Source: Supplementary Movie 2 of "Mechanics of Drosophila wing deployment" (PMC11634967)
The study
The authors image Drosophila melanogaster just after emergence from the pupal case, when the wings are still folded, and combine imaging, pressure recordings, mechanical tests and modelling to study how the wings deploy.

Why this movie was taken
It is part of the basic description of the whole animal, complementing views of the wings from above. A fly (wild-type Oregon-R according to the methods; sex not stated) was collected right after eclosion, briefly anaesthetised with CO2 and glued by the dorsal thorax to a thin fibre (120 µm), leaving the wings free. It is filmed from the side by bright-field microscopy, in greyscale, with no fluorescent marker. Single panel, after an opening title card. White arrows were added by the authors to mark the site of the pharyngeal pump on the head. The ptilinum is a pouch on the head. A clock in seconds is printed at top left and reads 25.40 s in the last frame; the frame interval is not stated. Scale bar 1 mm.

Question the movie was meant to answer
What movements or shape changes, if any, do the head and abdomen show, and how do they relate in time?

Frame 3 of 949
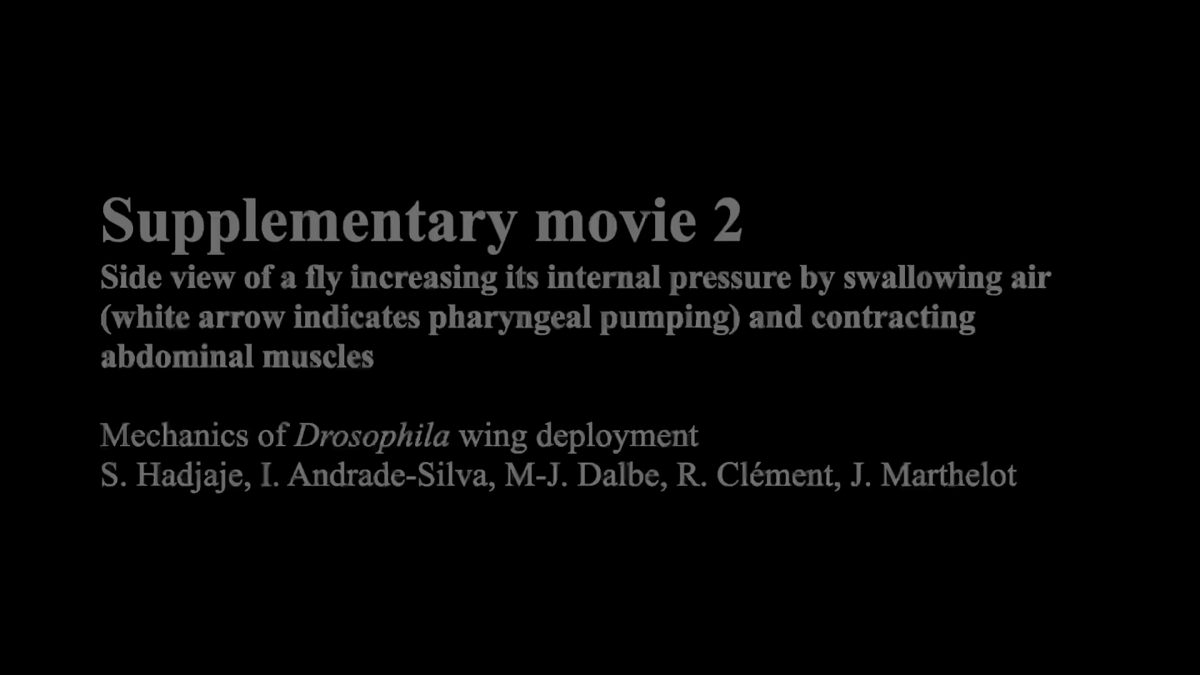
A newly emerged fly is a soft-bodied hydraulic system: its cuticle is still pliable, its wings are folded, and hemolymph fills a body cavity shared by head, thorax and abdomen. In newly eclosed flies and other insects, pharyngeal dilator muscles, anchored in the head, enlarge the pharynx to draw air in, and its elastic recoil sends the air on into the gut. The swollen gut takes up room in the body cavity, while abdominal muscles shorten or squeeze the body wall. Together these raise hemolymph pressure, which drives fluid into the wings and opens them before the cuticle tans and stiffens. The ptilinum, the head pouch used to push open the pupal case, is also still soft at this age and could bulge when pressure rises.

The side view should show whether the head pumps rhythmically, whether the abdomen changes shape, and whether the two are coupled or run on separate timescales. Pressure itself is not measured here and must be inferred from shape.

The fly is not yet visible, so its state cannot be judged. The title card states the authors' reading, air swallowing plus abdominal contraction, which the coming frames can test only through outward movements.

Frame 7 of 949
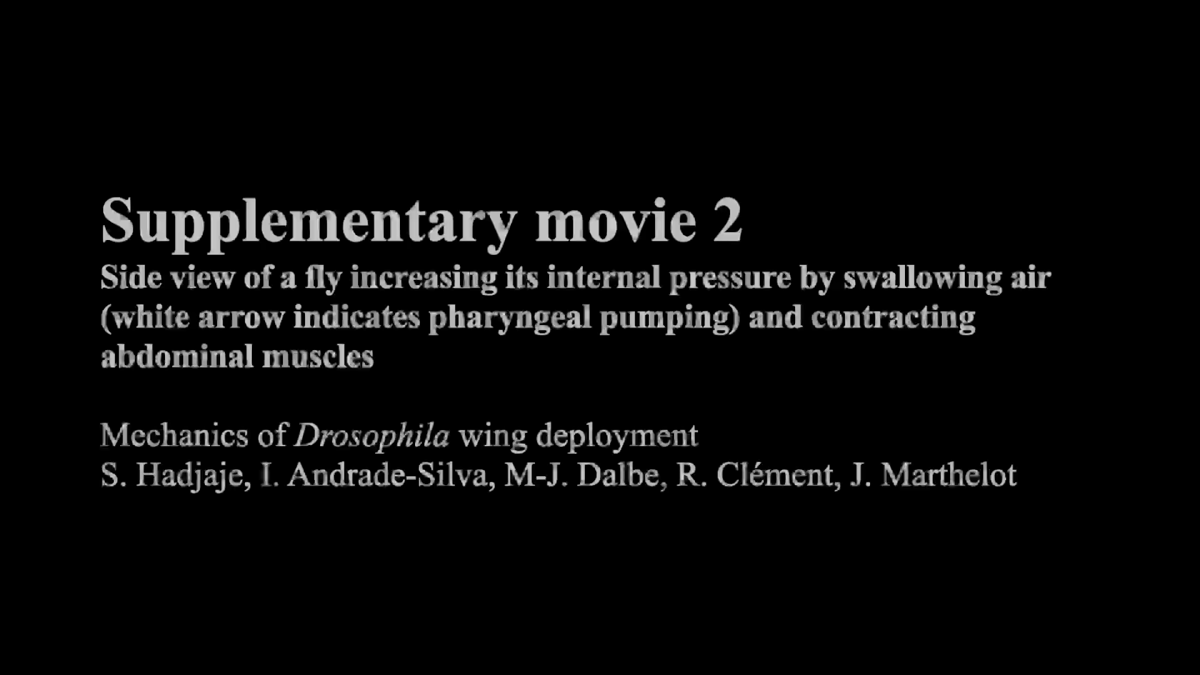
The fly is still not in view, since only the title card is showing, so this interval tells us nothing new about its head, abdomen or internal pressure. The proposed mechanism, air swallowing by the pharyngeal pump together with abdominal contraction, remains untested here.

When the fly appears, the two actions should be separable by their form. Pharyngeal pumping would show as brief, repeated movements at the arrowed site on the head, because each stroke can move only a small volume of air. Abdominal muscle contraction would probably show as a change in the length or girth of the whole abdomen. If the abdomen instead swells gradually as strokes accumulate, gut filling would be the simpler explanation. A bulging ptilinum that coincides with abdominal narrowing would suggest hemolymph being pushed forward.

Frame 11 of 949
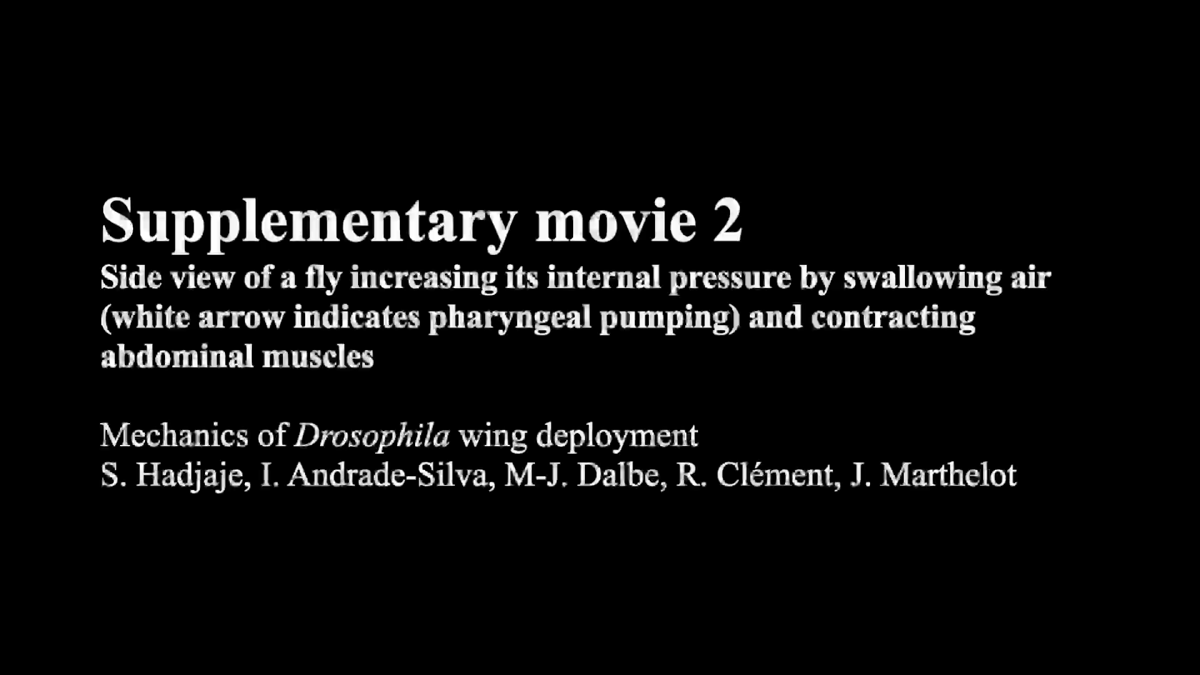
The fly has still not appeared, only the title card, so this interval adds no evidence about its pharynx, abdomen or internal pressure, and neither proposed pressure source is yet supported or weakened.

One point will matter once the animal is visible. The fly is glued by its dorsal thorax, so the thorax should serve as a fixed reference while the head and abdomen stay free to move. An abdomen that merely bends at its joint with the thorax would swing without changing its length or girth, which would say little about pressure. Real compression by the body-wall muscles should change the abdomen's own dimensions. Likewise, a nodding head would move as a whole, whereas a pharyngeal stroke should deform the soft cuticle locally.

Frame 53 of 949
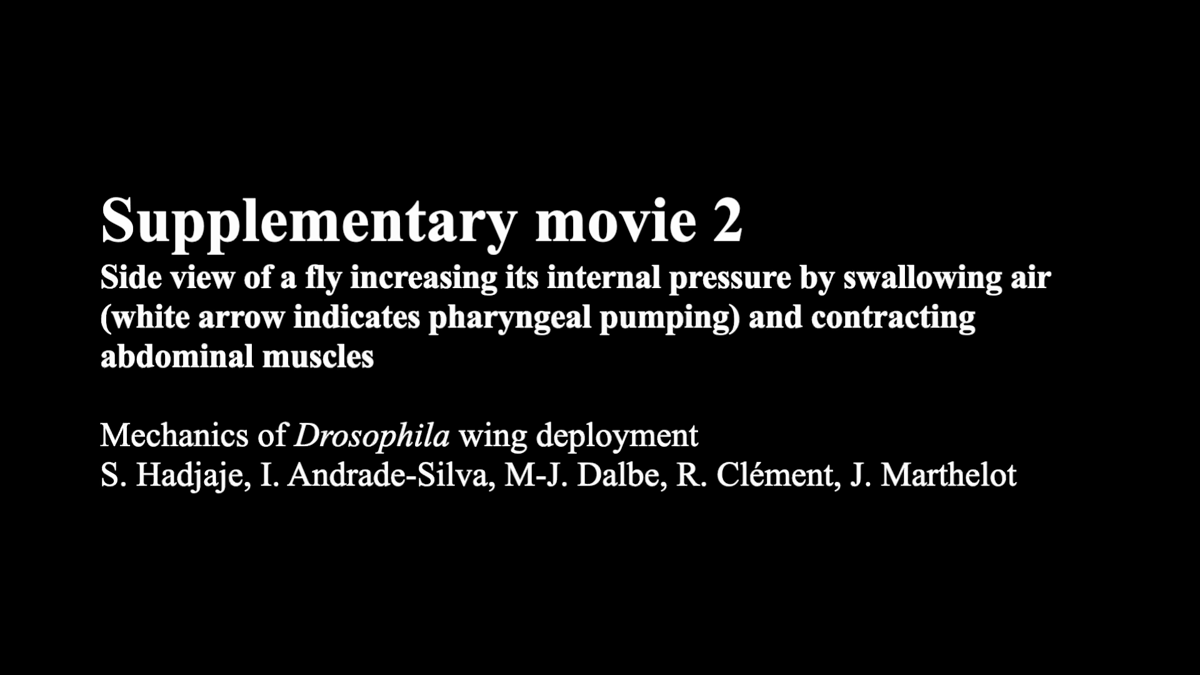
The fly is still hidden behind the title card, so nothing was learned about its pharynx, ptilinum, abdomen or internal pressure, and both proposed pressure sources remain untested.

Timing will be one of the more useful tests once the animal appears. Air in the gut is compressible and, if it is retained, each swallow should add to the last, so pumping would be expected to raise body volume slowly over many strokes. Muscle contraction only redistributes or compresses what is already inside, so it could change abdominal shape quickly and reverse when the muscles relax. If the two are coordinated, the abdomen would probably hold its squeeze while the pharynx pumps, or tighten at a fixed phase of the strokes; if they are independent, the head rhythm should continue unchanged whatever the abdomen does.

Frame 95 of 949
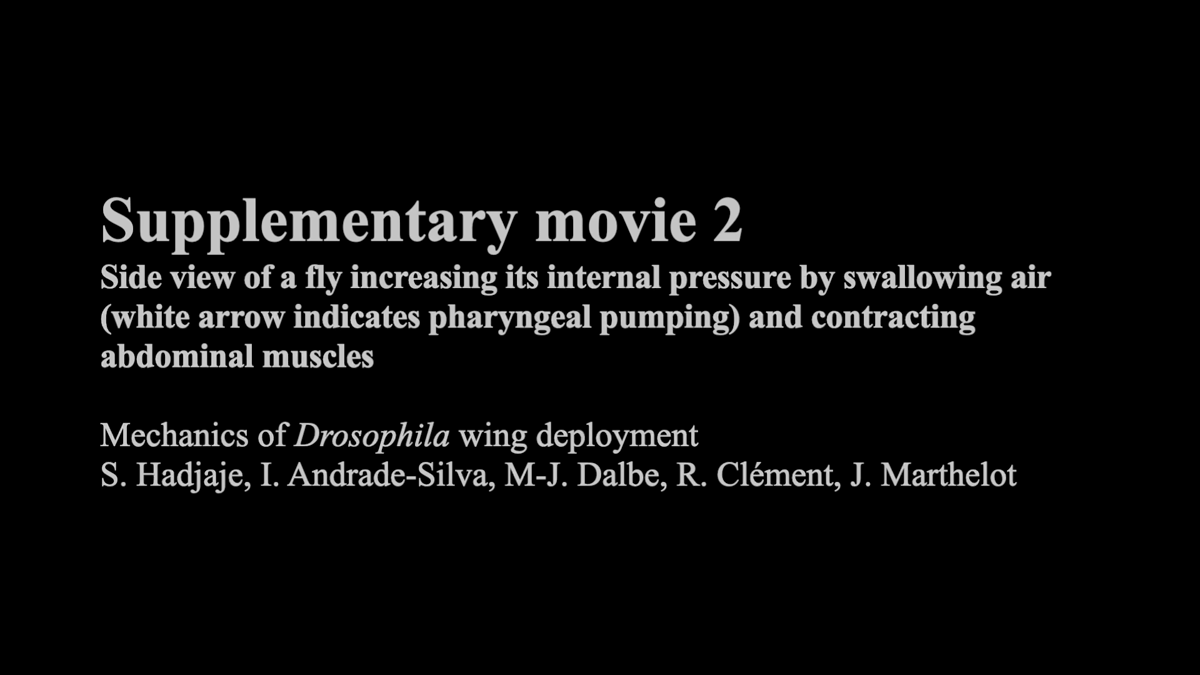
The fly has still not come into view. The title card is only fading out, so this interval says nothing about its pharynx, ptilinum, abdomen or internal pressure, and both proposed pressure sources remain untested.

The first view of the animal will not necessarily show a resting state. The fly was briefly anaesthetised with CO2 before it was glued, and in insects CO2 generally silences motor activity, so pumping and abdominal contraction probably resume only once the nervous system recovers. How long the fly had to recover before this recording is not given. An abdomen that is already narrow or elongated at the start could therefore reflect a contraction already under way, and only later changes measured against that starting shape can show what the muscles are doing.

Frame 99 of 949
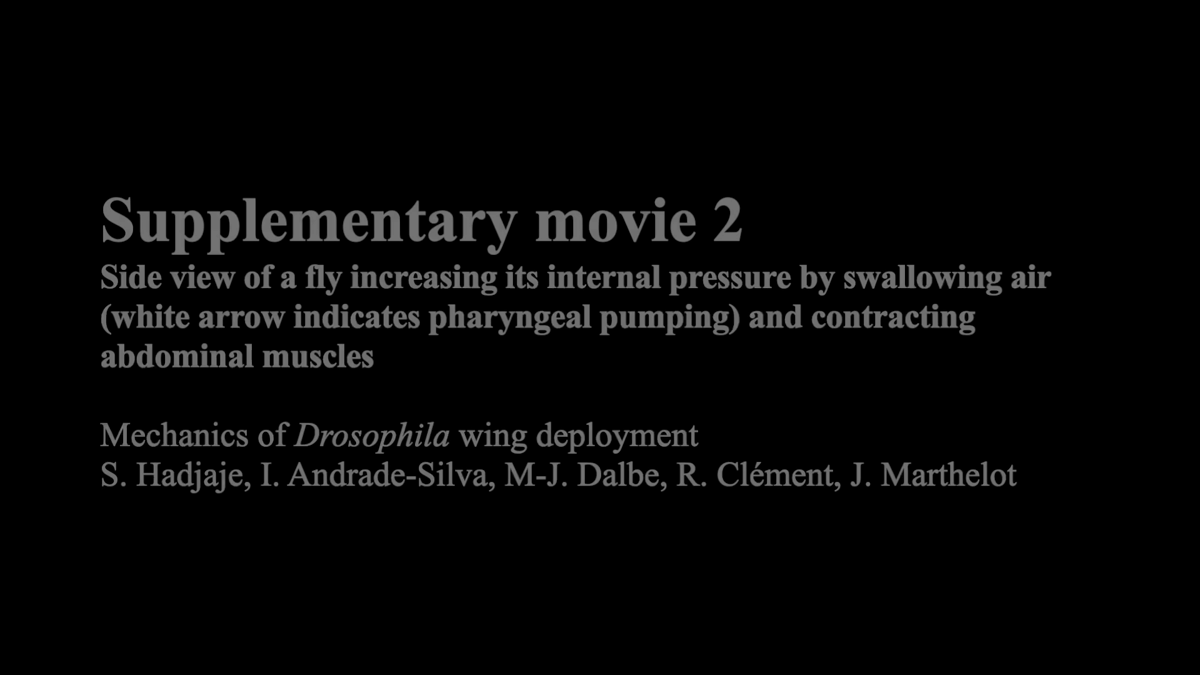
The fly remains out of view while the title card continues to fade, so this interval shows nothing of its pharynx, ptilinum or abdomen, and neither pressure source is tested yet.

One point bears on how any timing should be read later. In other work on newly emerged Drosophila, a small set of neurons releasing the hormone bursicon was found to promote wing expansion, including both air swallowing and sustained abdominal contraction. A shared command of this kind could switch the two on in the same period without locking each pharyngeal stroke to an abdominal movement. If the head and abdomen turn out to be active together but at different tempos, that would therefore fit a common trigger acting on separate motor circuits, although this movie cannot identify the neurons or the hormone.

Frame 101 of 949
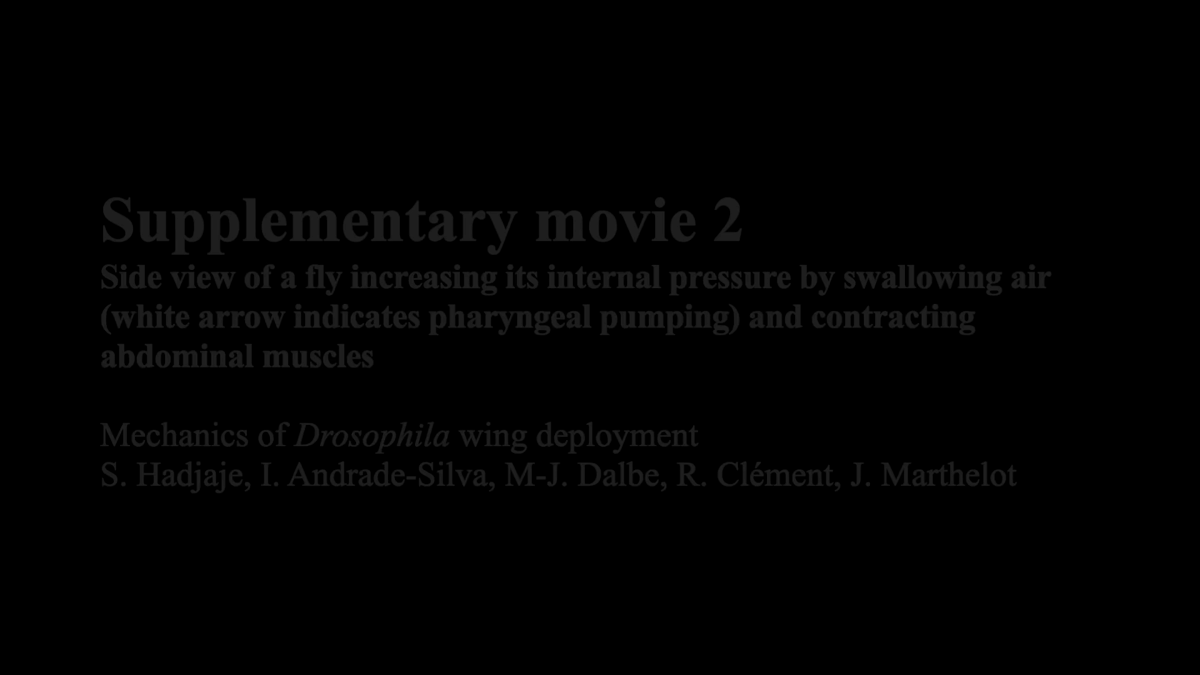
The fly is still out of view as the last of the title card fades, so neither its pharynx nor its abdomen has shown any activity, and both proposed pressure sources remain untested.

The length of the recording limits what the animal can reveal. The clock ends at 25.40 s, whereas wing expansion in Drosophila is known from other work to take minutes. A record this short could contain many pharyngeal strokes and perhaps one or a few abdominal contractions, but probably only a small part of any slow filling of the gut. If the abdomen fails to swell visibly, that would therefore not rule out air swallowing. A rapid change in its shape would point more to its muscles than to accumulated air.

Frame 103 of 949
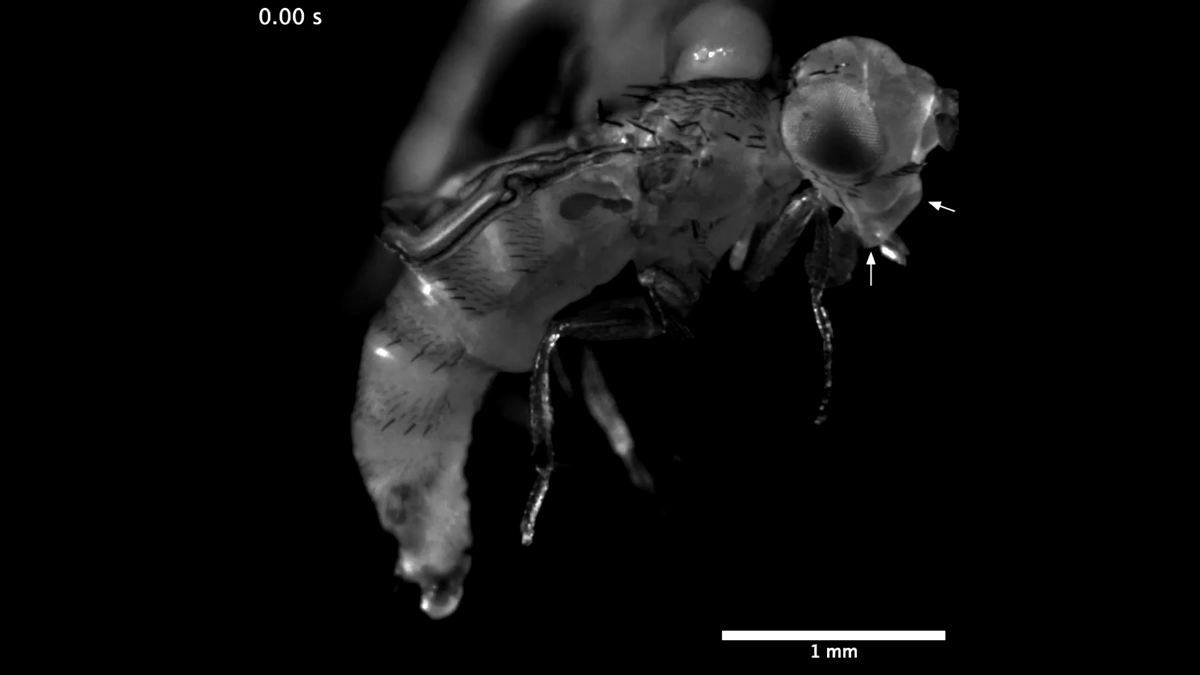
The fly now comes into view in its pre-expansion state: the wing is still a narrow, pleated strip along its back, reaching only over about the front third of the abdomen, so hemolymph has not yet spread the blade. Its soft abdomen is long, curls downward and is uneven in girth. The front segments bulge on the belly side, then give way abruptly to a narrower rear half. This could mean that body-wall muscles are already squeezing the rear and pushing fluid or gut contents forward, but newly emerged flies are normally elongated, so shape alone does not show contraction.

One arrow marks the clypeus, the plate on the lower face, and the other the base of the mouthparts. In horse flies the dilator muscles of the first suction pump arise on the clypeus (PMC4175409), so each suction stroke should tug a clypeus as soft as this one inward. The front of the head looks uneven and full, but a single view cannot show whether the ptilinum is pulsing. At 0.00 s this is only a baseline: neither pumping nor contraction has been seen yet.

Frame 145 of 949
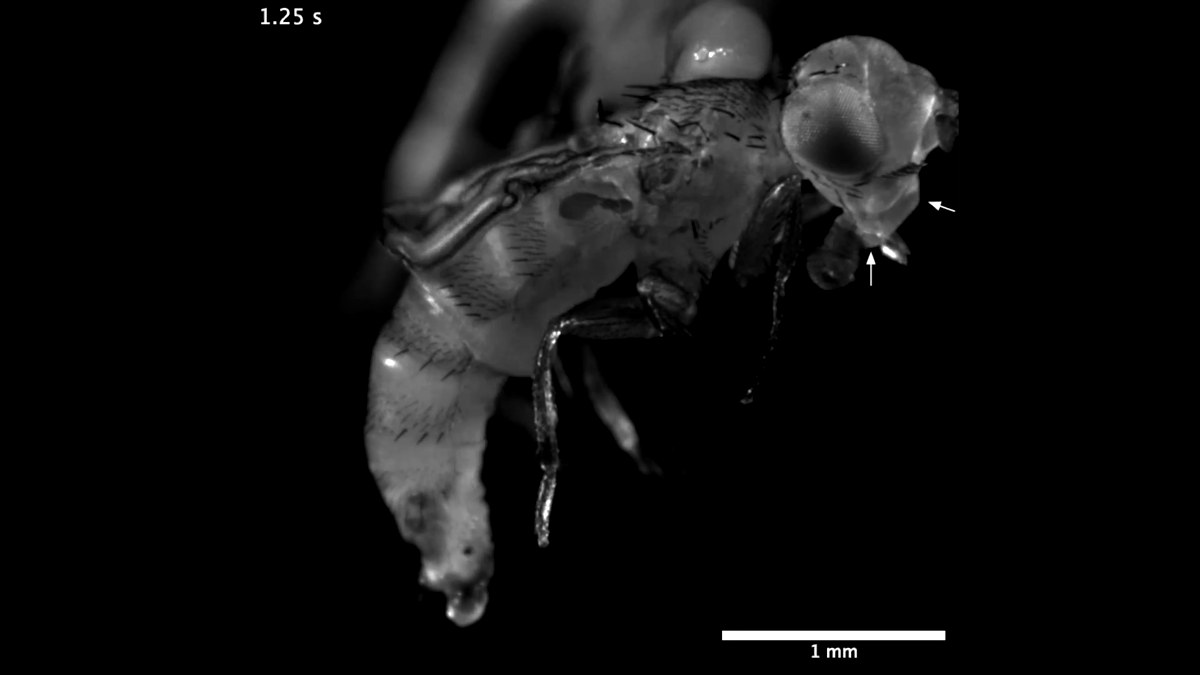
The fly is already pumping: the clypeus, at the arrowed lower face, snaps inward at 0.54 s and again at 1.20 s, each time by about 0.01 mm and for roughly 0.2 s, then springs back out. The pharyngeal dilators that pull on this plate probably contract in each stroke, drawing air in, while the soft cuticle recoils between strokes.

The abdominal muscles meanwhile steer the abdomen more than they squeeze it. Over the first second the rear abdomen turns slowly about its long axis, bringing a small dark spot near the tip from the belly edge into side view. Between 1.05 and 1.25 s the rear half swings forward under the body, overlapping the second stroke, with length and girth hardly changed. This looks like bending and twisting, probably from unequal shortening of body-wall muscles on the two sides. The soft front of the head, where the ptilinum lies, bulges about 0.01 mm further out over the interval, which would fit a small pressure rise, although pressure is not recorded.

A foreleg sweeps backward well before the swing, so motor activity is present despite the earlier CO2. The wing remains folded, as expected over so short a time.

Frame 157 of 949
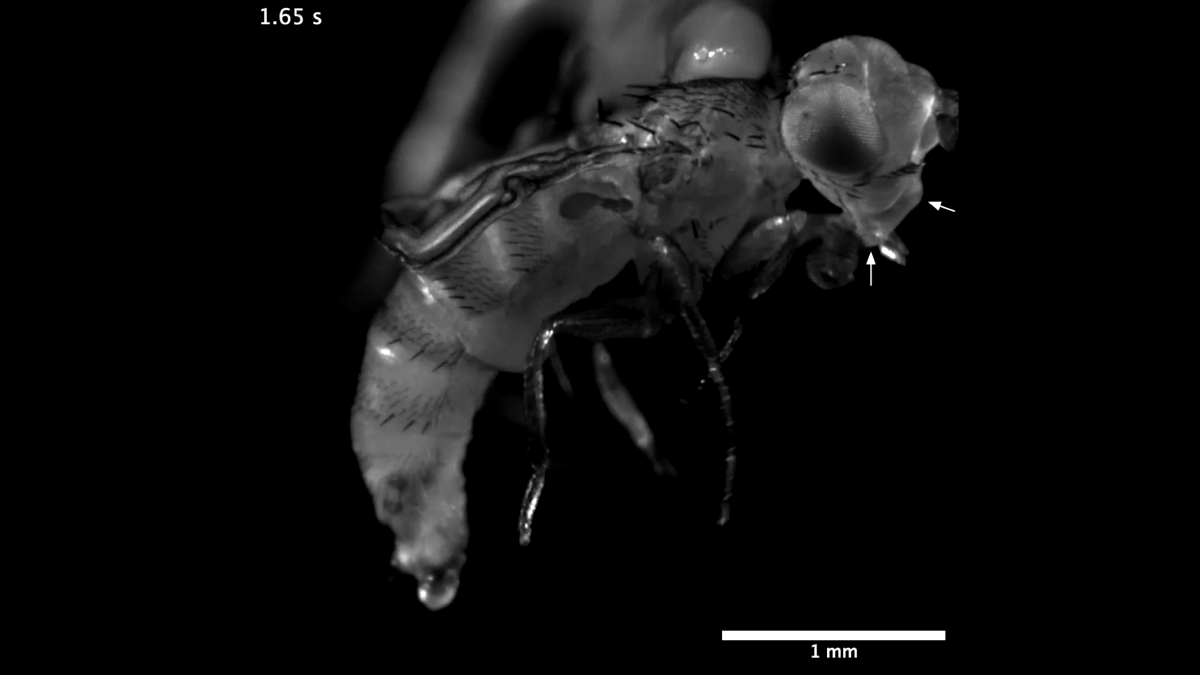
The abdominal muscles are now reversing their earlier bend and twist, and begin a slight shortening. The rear half swings back from under the body, slowly at first and faster after about 1.50 s, while the small dark spot near its tip turns back out of side view by 1.65 s. Muscles on the bent side probably relax while their opponents shorten, perhaps helped by elastic recoil of the soft cuticle. The rear abdomen also loses about 0.03 mm of length without narrowing visibly, so longitudinal muscles may be starting to pull, but the change is still too small to separate from rotation.

The legs move too: a middle leg swings rapidly into view around 1.45 to 1.50 s, and a foreleg lifts by 1.65 s as the abdomen moves faster. This overlap suggests general posture or struggling against the tether, rather than a dedicated pressure stroke. The clypeus springs back to its full outline by about 1.35 s, completing the recoil of the stroke at 1.20 s, and then stays out. The abdomen is therefore still moving after the pharyngeal stroke has ended.

